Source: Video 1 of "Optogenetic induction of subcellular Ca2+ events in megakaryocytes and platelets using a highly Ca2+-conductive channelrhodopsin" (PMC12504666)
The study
The authors put ChR2 XXM2.0, a blue-light-gated cation channel engineered for calcium permeability, into cultured mouse bone marrow-derived megakaryocytes by viral transduction, and use light on whole cells or small regions to study the role of calcium in these cells.

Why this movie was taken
It is part of testing the channel in megakaryocytes. Channel-expressing cells spread on fibrinogen were preincubated for 10 min with 10 µM Cal 590 (red), a dye for intracellular calcium that is brighter when calcium rises. Illumination was global (488 nm, whole cell) for 3 min; the file description says a circle marks the illuminated area. The movie opens with a text card, followed by a single red-channel confocal view. Two cells are visible in the last frame; from the material available it is unsure which is illuminated. The printed clock gives time during illumination and reads 03:00 (min:s) at the end; the frame interval is not stated. Scale bar 22 µm.

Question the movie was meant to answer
Does the intracellular calcium signal change during blue illumination, and if so, in which cells, when and where?

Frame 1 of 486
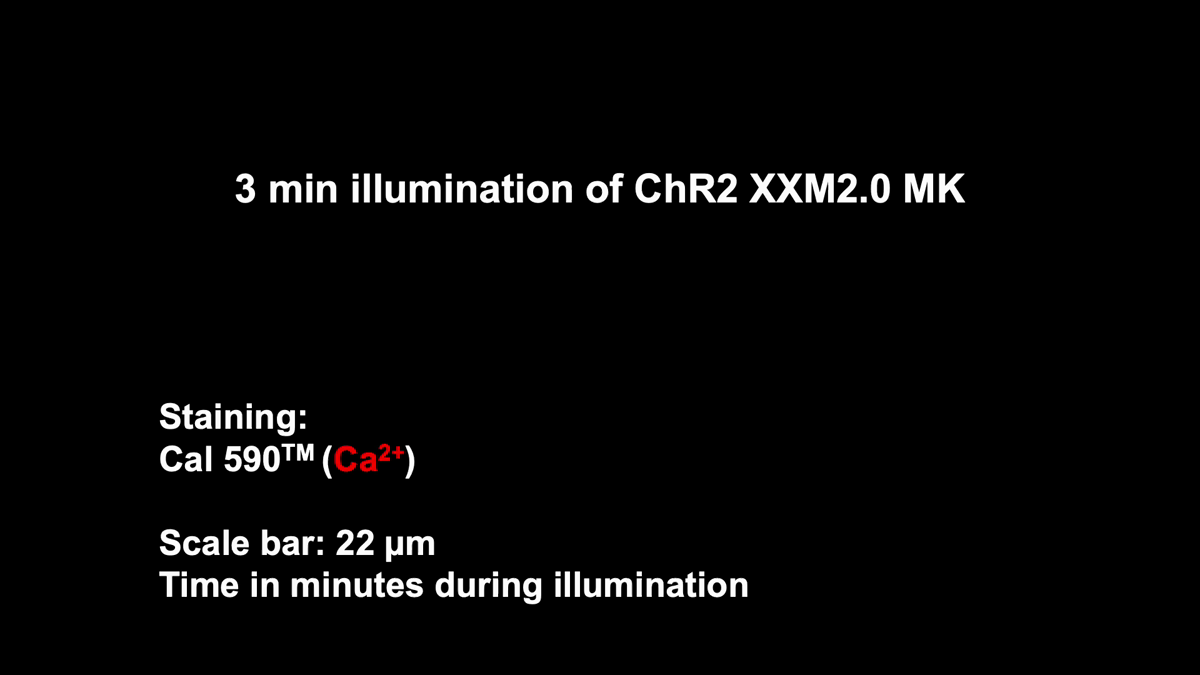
Megakaryocytes are the large, polyploid marrow cells that make platelets, and here mouse megakaryocytes have spread on fibrinogen, which they are known to grip mainly through the integrin αIIbβ3. From other work, a resting megakaryocyte holds cytosolic calcium near 100 nM, against millimolar levels outside, by pumping it out across the plasma membrane and into the ER. Receptors that activate phospholipase C normally raise it by IP3-driven store release followed by store-operated entry through STIM1 and Orai1 (PMC5187855).

ChR2 XXM2.0 offers a way past those receptors: blue light isomerises its retinal, the pore opens, and cations including calcium should flow down their gradients. In leaf cells, light on XXM 2.0 gave sustained cytosolic calcium rises together with membrane depolarisation (PMC11424491), so here too any calcium rise could combine direct entry with secondary release from stores. Cal 590 reports the net cytosolic result, so the test is whether its signal rises during 3 min of 488 nm light, how fast, and whether it is sustained or cleared by the pumps.

No cell is visible yet; this frame is only the title card, naming the channel, the dye and time counted during illumination. The cells' resting calcium and any response therefore remain unknown, and a clock starting with the light may leave little dark baseline.

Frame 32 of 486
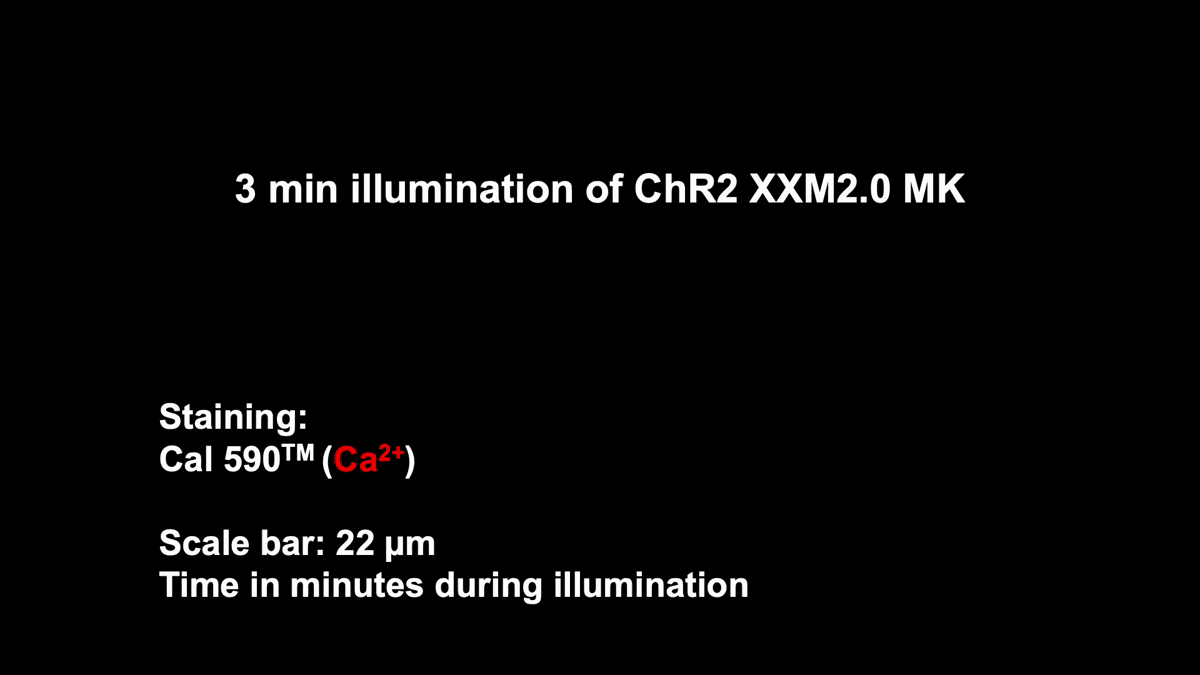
The megakaryocytes have still not come into view: the title card is unchanged through frame 32, so this interval says nothing about their calcium, either at rest or under blue light. No illumination time has been counted yet either, so these frames cannot serve as a dark baseline.

The first cell image will therefore matter most. If ChR2 XXM2.0 carries enough calcium on its own, the Cal 590 signal should probably start climbing within seconds of the light and stay up while the pore is open. A delayed, wave-like or oscillating rise would instead point to stores joining in. A neighbouring cell that receives little light or expresses little channel would be the most useful internal comparison.

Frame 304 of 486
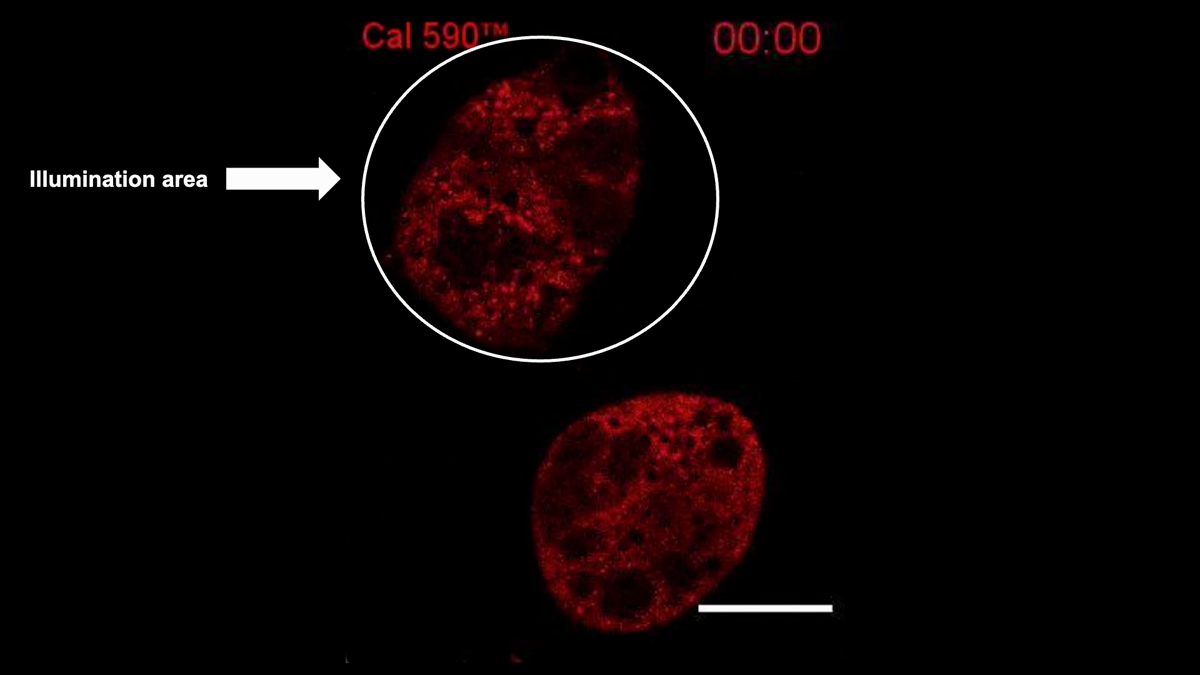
Two spread megakaryocytes now show their starting calcium signal as illumination begins (clock 00:00): one lies wholly inside the illumination circle, the other wholly outside, so the experiment has a built-in neighbour control. Both are about 40 µm or more across, as expected of polyploid cells, and both already give moderate Cal 590 signal. Because the dye is single-wavelength, differences between them may reflect loading or thickness as much as resting calcium, so each cell is best judged against itself.

In the targeted cell the signal is grainy, concentrated in puncta around large dim regions; the neighbour is more even, with many round dark gaps. The dim areas are probably nuclear lobes and vacuoles, and the puncta probably dye trapped in organelles, which would respond less faithfully than cytosolic dye.

No response can be read from one time point, and the neighbour's ChR2 XXM2.0 expression is unknown.

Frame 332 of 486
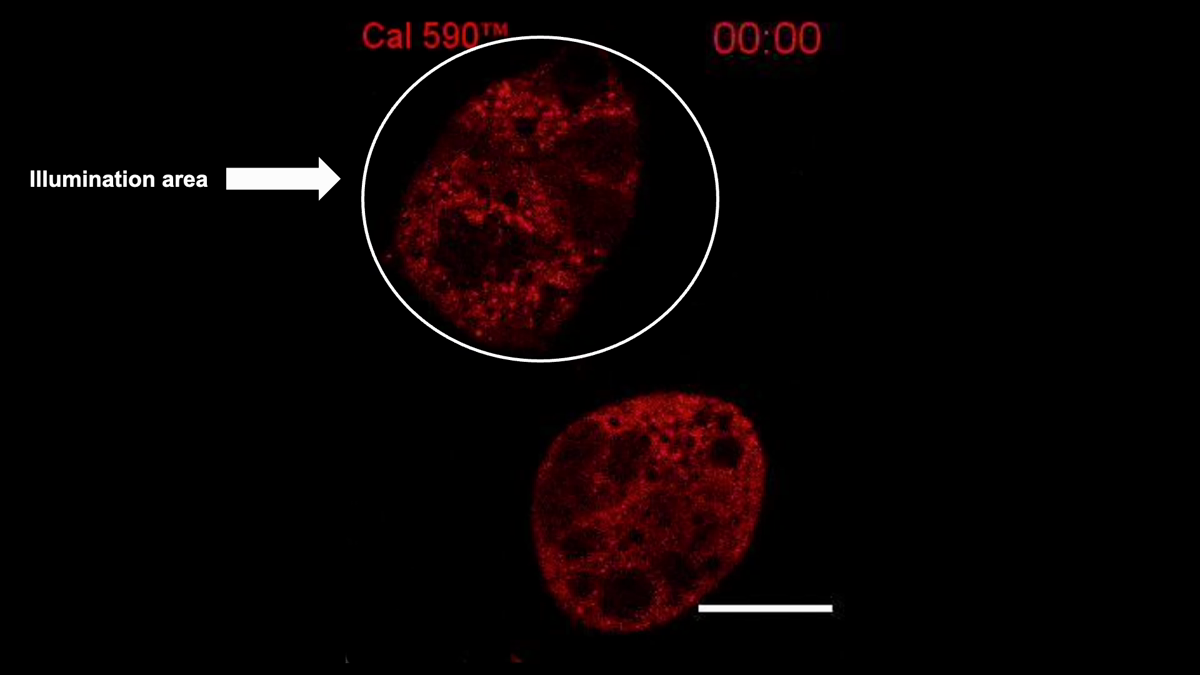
Neither megakaryocyte has moved on in biological time: the clock still reads 00:00, and each punctum in the targeted cell and each dark gap in its neighbour sits exactly where it was. In living cells, small organelles normally jitter within seconds, so this is almost certainly one starting image held on screen rather than a stretch of steady calcium.

The unchanged Cal 590 signal therefore says nothing yet about whether ChR2 XXM2.0 has opened, and it is not a measured baseline showing that resting calcium is stable. Each cell still has a single starting point against which its later signal can be compared.

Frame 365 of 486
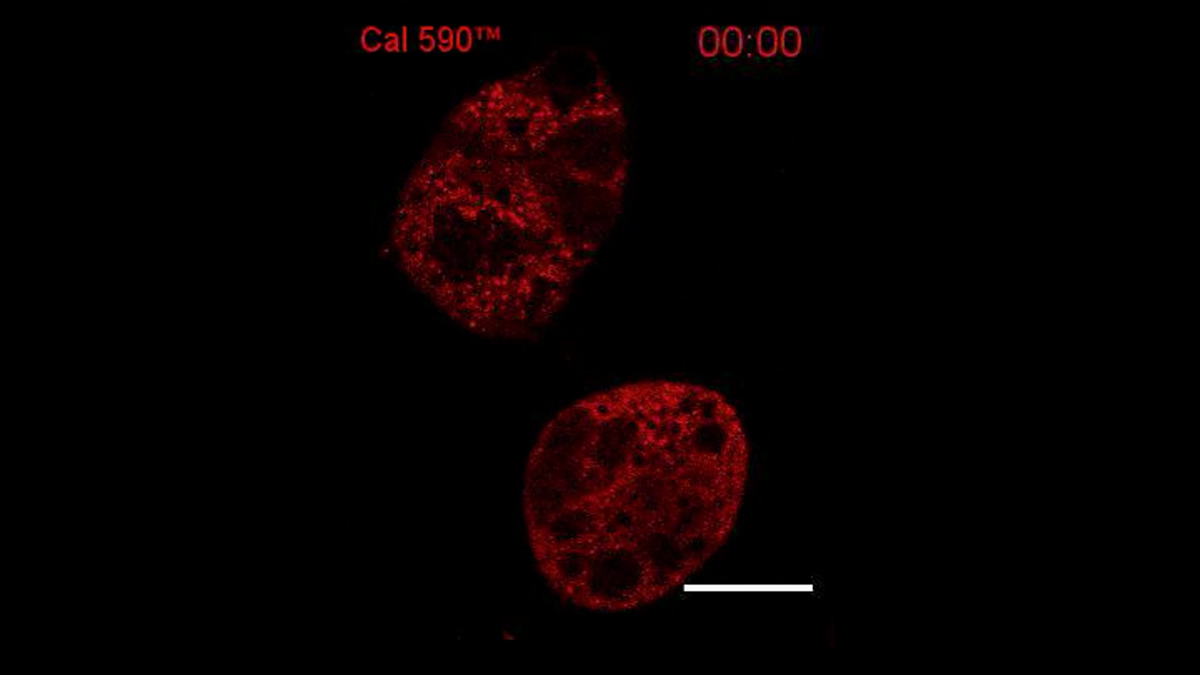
Both megakaryocytes are still at their starting state: the clock reads 00:00, and the same puncta in the targeted cell and the same dark gaps in its neighbour are in place, with no clear change in Cal 590 signal in either. Their slightly smaller outlines are not contraction, because the scale bar shrinks in the same proportion as the view switches from the annotated still to the recording itself.

The circle is no longer drawn, so the upper cell has to be remembered as the illuminated one. Whether ChR2 XXM2.0 has begun to admit calcium cannot be told from this time point. Any brightness comparison should start here, within this version of the image. The most telling sign of real cytosolic calcium entry would be a rise in the diffuse signal between the targeted cell's puncta, since dye probably trapped in organelles could stay bright regardless.

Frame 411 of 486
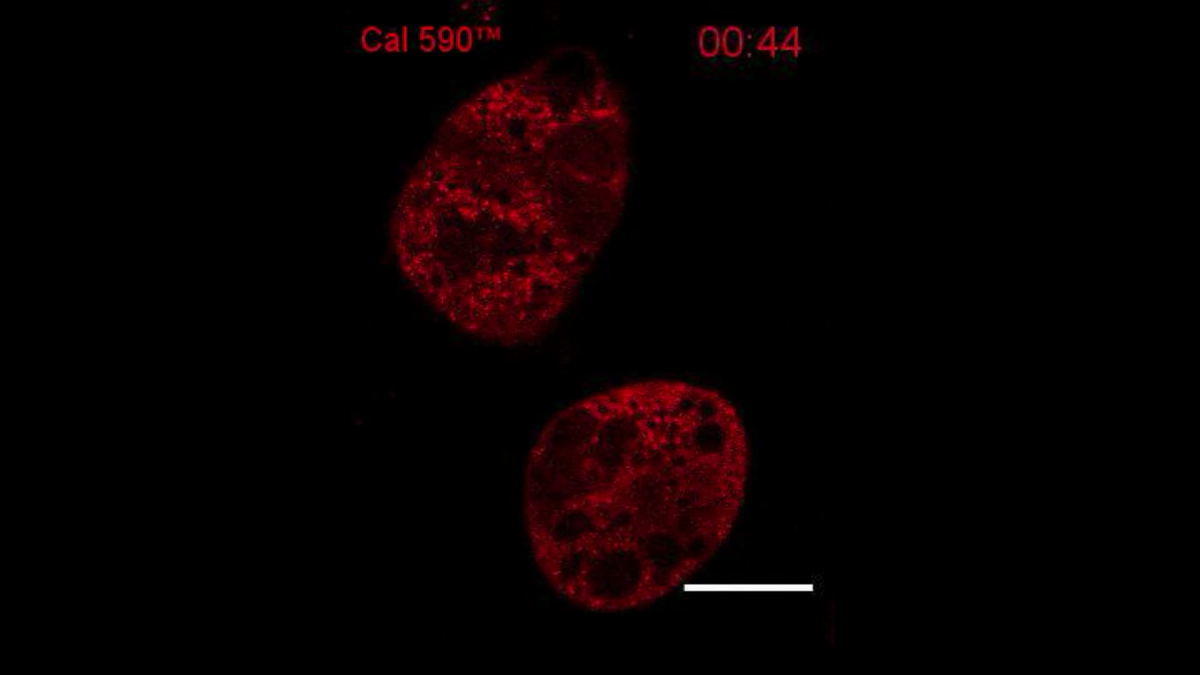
The targeted megakaryocyte gains calcium steadily from the first seconds of blue light. Its mean Cal 590 signal is already about 4% up in the first live image at 00:02, 16% by 00:20 and 25% by 00:44, with no sudden flood and no wave crossing it. The gain is cell-wide. The smooth, probably nuclear, regions start dim and so gain most in proportion, by about half in the pair facing away from most of the puncta and by about three quarters in the lobe amid the lower puncta. The end nearest its neighbour roughly doubles. The puncta-rich cytoplasm rises by a similar absolute amount, only 10 to 20% of its bright start, as if a diffuse signal were being added on top of trapped dye. This early, ramp-like start fits entry through ChR2 XXM2.0, with pumps and buffers probably slowing the climb. If the dim regions are nuclear lobes, calcium could reach them through nuclear pores.

The neighbour gains only about 2% and keeps its outline, which argues against a shared change in bath, detector or focus. Local flattening or dye leaking from organelles in the targeted cell could still add to its rise. That cell's margin facing the neighbour also lies about 1 µm further out, either slight spreading or a thin edge filling with signal. Puncta and vacuoles have now rearranged in both cells, so this is live recording, supporting the view that the earlier stillness was a held image.

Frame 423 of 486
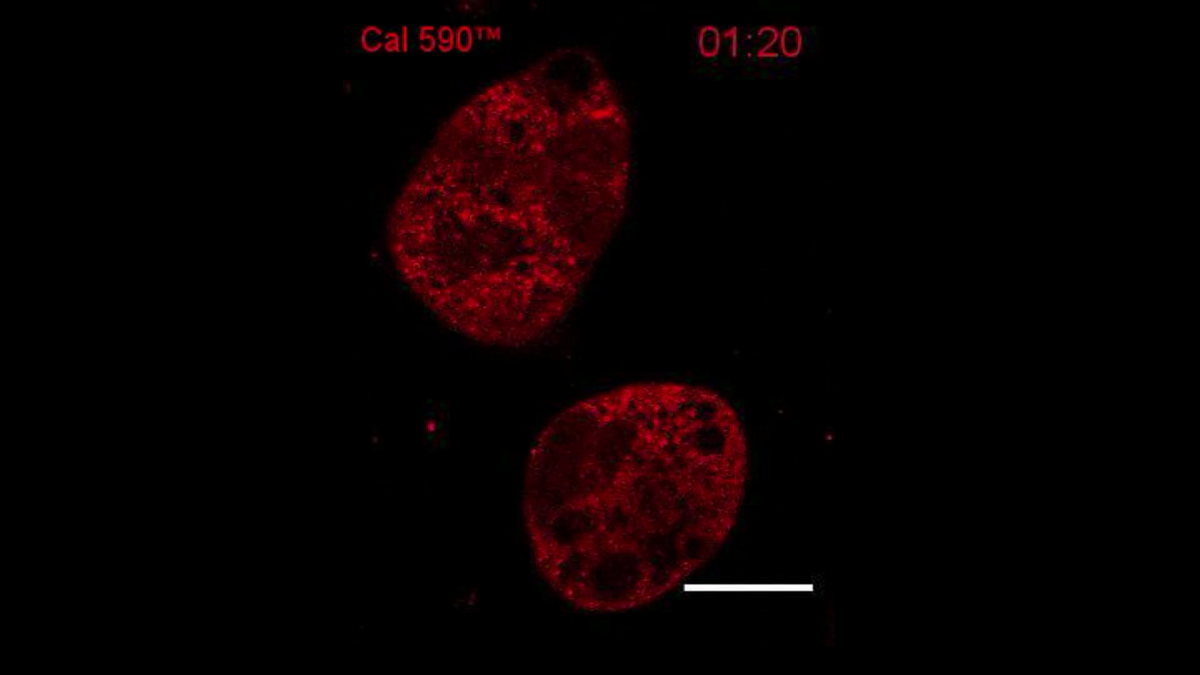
The targeted megakaryocyte keeps gaining calcium at an almost unchanged pace, its mean Cal 590 signal climbing from about 25% to 43% above the start between 00:44 and 01:20. A nearly constant slope fits ChR2 XXM2.0 staying open and letting calcium in faster than pumps and buffers take it up. The smooth, probably nuclear, regions facing away from most of the puncta brighten by a further third or so, and the lobe amid the lower puncta by a similar or larger share, so the puncta stand out less although most puncta-rich cytoplasm is not losing signal. The thin seam between two probable nuclear lobes becomes harder to see, partly because the lobes on either side are filling in and perhaps partly through small movements. No step, wave or oscillation crosses the cell, so there is no sign of a large, regenerative store release, although slow store leak could contribute.

The neighbour gains only about 3% over the same time, so the rise remains strongly biased to the illuminated cell. Dye escaping from organelles into the cytosol would raise the diffuse signal but should dim the puncta-rich areas, which does not happen overall. The targeted cell does not contract. Its side facing the neighbour now reaches roughly 1.5 to 2 µm beyond its starting position, which suggests slight local spreading or thickening there.

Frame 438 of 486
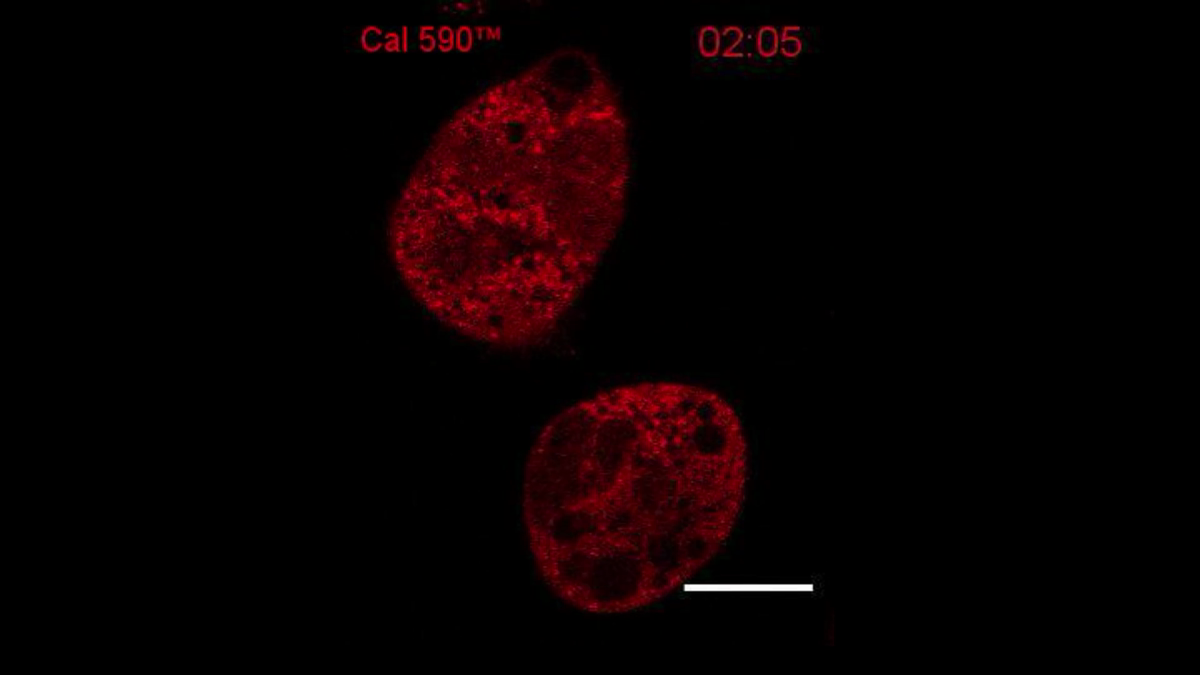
The targeted megakaryocyte is still accumulating calcium, its mean Cal 590 signal rising from about 43% to 59% above the start between 01:20 and 02:05. The slope is slightly gentler than before, so removal may be beginning to catch up with ChR2 XXM2.0 entry, but the cell has not reached a plateau. The balance differs between regions. The cytoplasm with the lower puncta has levelled off, while the smooth, probably nuclear, regions on the opposite side gain about another 30% and now hold more than twice their starting signal. Thinner parts, with more membrane for their volume, might reach balance sooner, but this is a guess. No wave, spike or oscillation crosses the cell, so stores still show no sign of regenerative release.

The puncta remain sharp at 02:05, which weakens the idea that organelles are steadily losing dye. The thin seam between the probable nuclear lobes reappears around 01:44 even as the lobes brighten, so its earlier fading was not purely a matter of calcium filling and probably included lobe movement or focus.

The neighbour's vacuoles and lobe borders shift and become clearer, while its mean signal stays level. The targeted cell's side facing it is about 2 µm further out than at the start, and no edge retracts in a way that would suggest contraction.

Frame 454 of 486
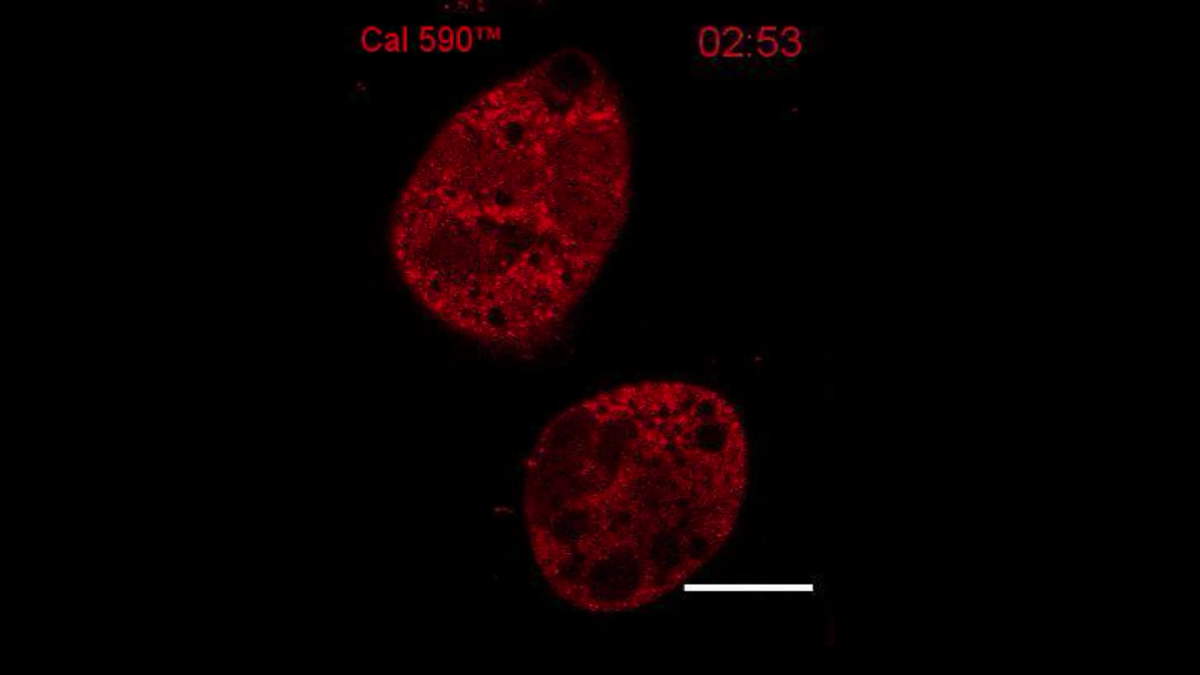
The targeted megakaryocyte goes on gaining calcium, its mean Cal 590 signal climbing from about 59% to 75% above the start between 02:05 and 02:53. The climb is only moderately slower than in the first minute, so ChR2 XXM2.0 entry still probably outpaces pumps and buffers. The smooth, probably nuclear, regions away from most of the puncta rise most, to about three times their starting signal. The cytoplasm with the lower puncta stays level, and the lobe amid them gains little and remains darker. Calcium gradually filling or leaking from stores could contribute, but with no wave or spike, regenerative release is still not evident.

The neighbour stays within 4 to 7% of its starting signal throughout, a drift no larger than its earlier changes. It could reflect a little stray blue light on its own channels or slight changes in position or detection, and it is far too small to explain the targeted cell's rise.

The targeted cell's side facing the neighbour now lies about 2 to 3 µm beyond its starting position, with a faint fringe outside it becoming more visible. The neighbour's edge stays put, so this is probably slight local spreading or thickening rather than a focus change of the whole field. Nearly 3 min of light has caused no obvious contraction.

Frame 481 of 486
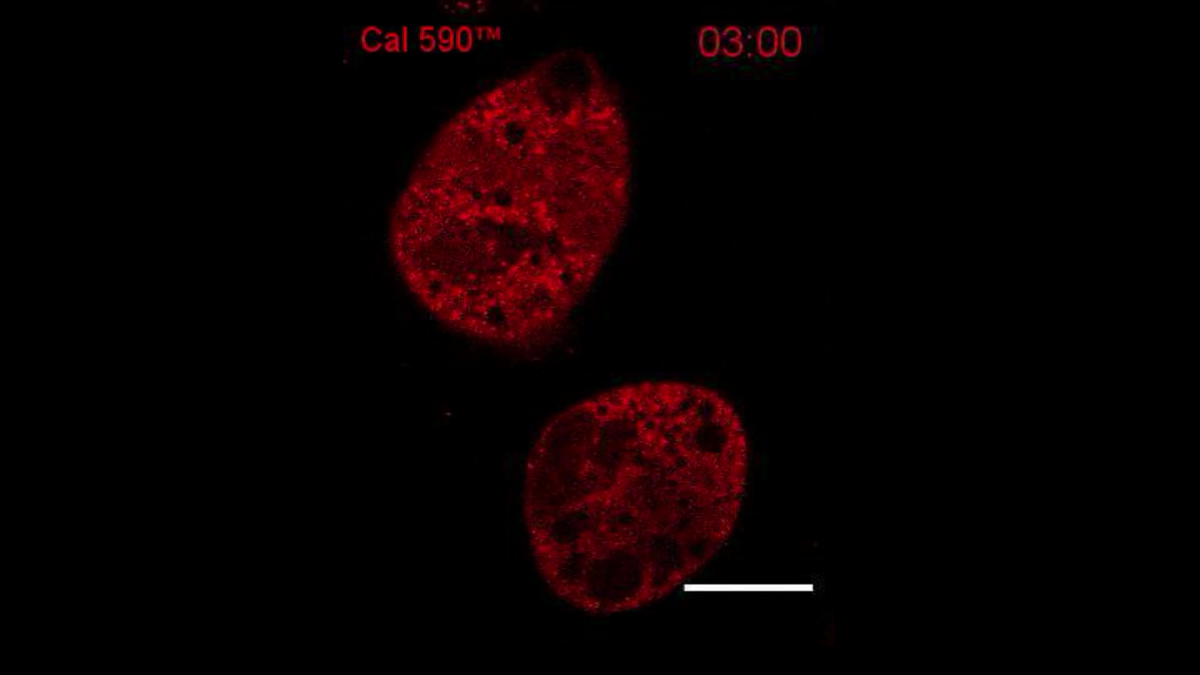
The targeted megakaryocyte ends its 3 min of blue light with clearly raised calcium signal: mean Cal 590 brightness is about 1.75 times its starting value, and about three times in the smooth, probably nuclear, regions away from most of the puncta. From 02:53 to 03:00 the mean is level, but these are only three time points, and pauses this short occurred within the earlier climb, so they do not show that entry and removal have balanced. Small granules become visible over one of the smooth regions and the seam between the probable lobes fades again, which fits moving organelles or a small focus shift. The cell is then frozen at 03:00, a held final image.

The neighbour keeps its dark vacuoles and ends only about 6% above its start.

Overall, the illuminated cell shows a large, gradual and sustained gain that begins within seconds, without a wave, spike or contraction, and with slight outward movement of the side facing its neighbour. This is what steady ChR2 XXM2.0 entry running ahead of pumps and buffers would produce. Without a dark recovery or an illuminated channel-free cell, the movie cannot show whether the rise reverses or requires the channel.

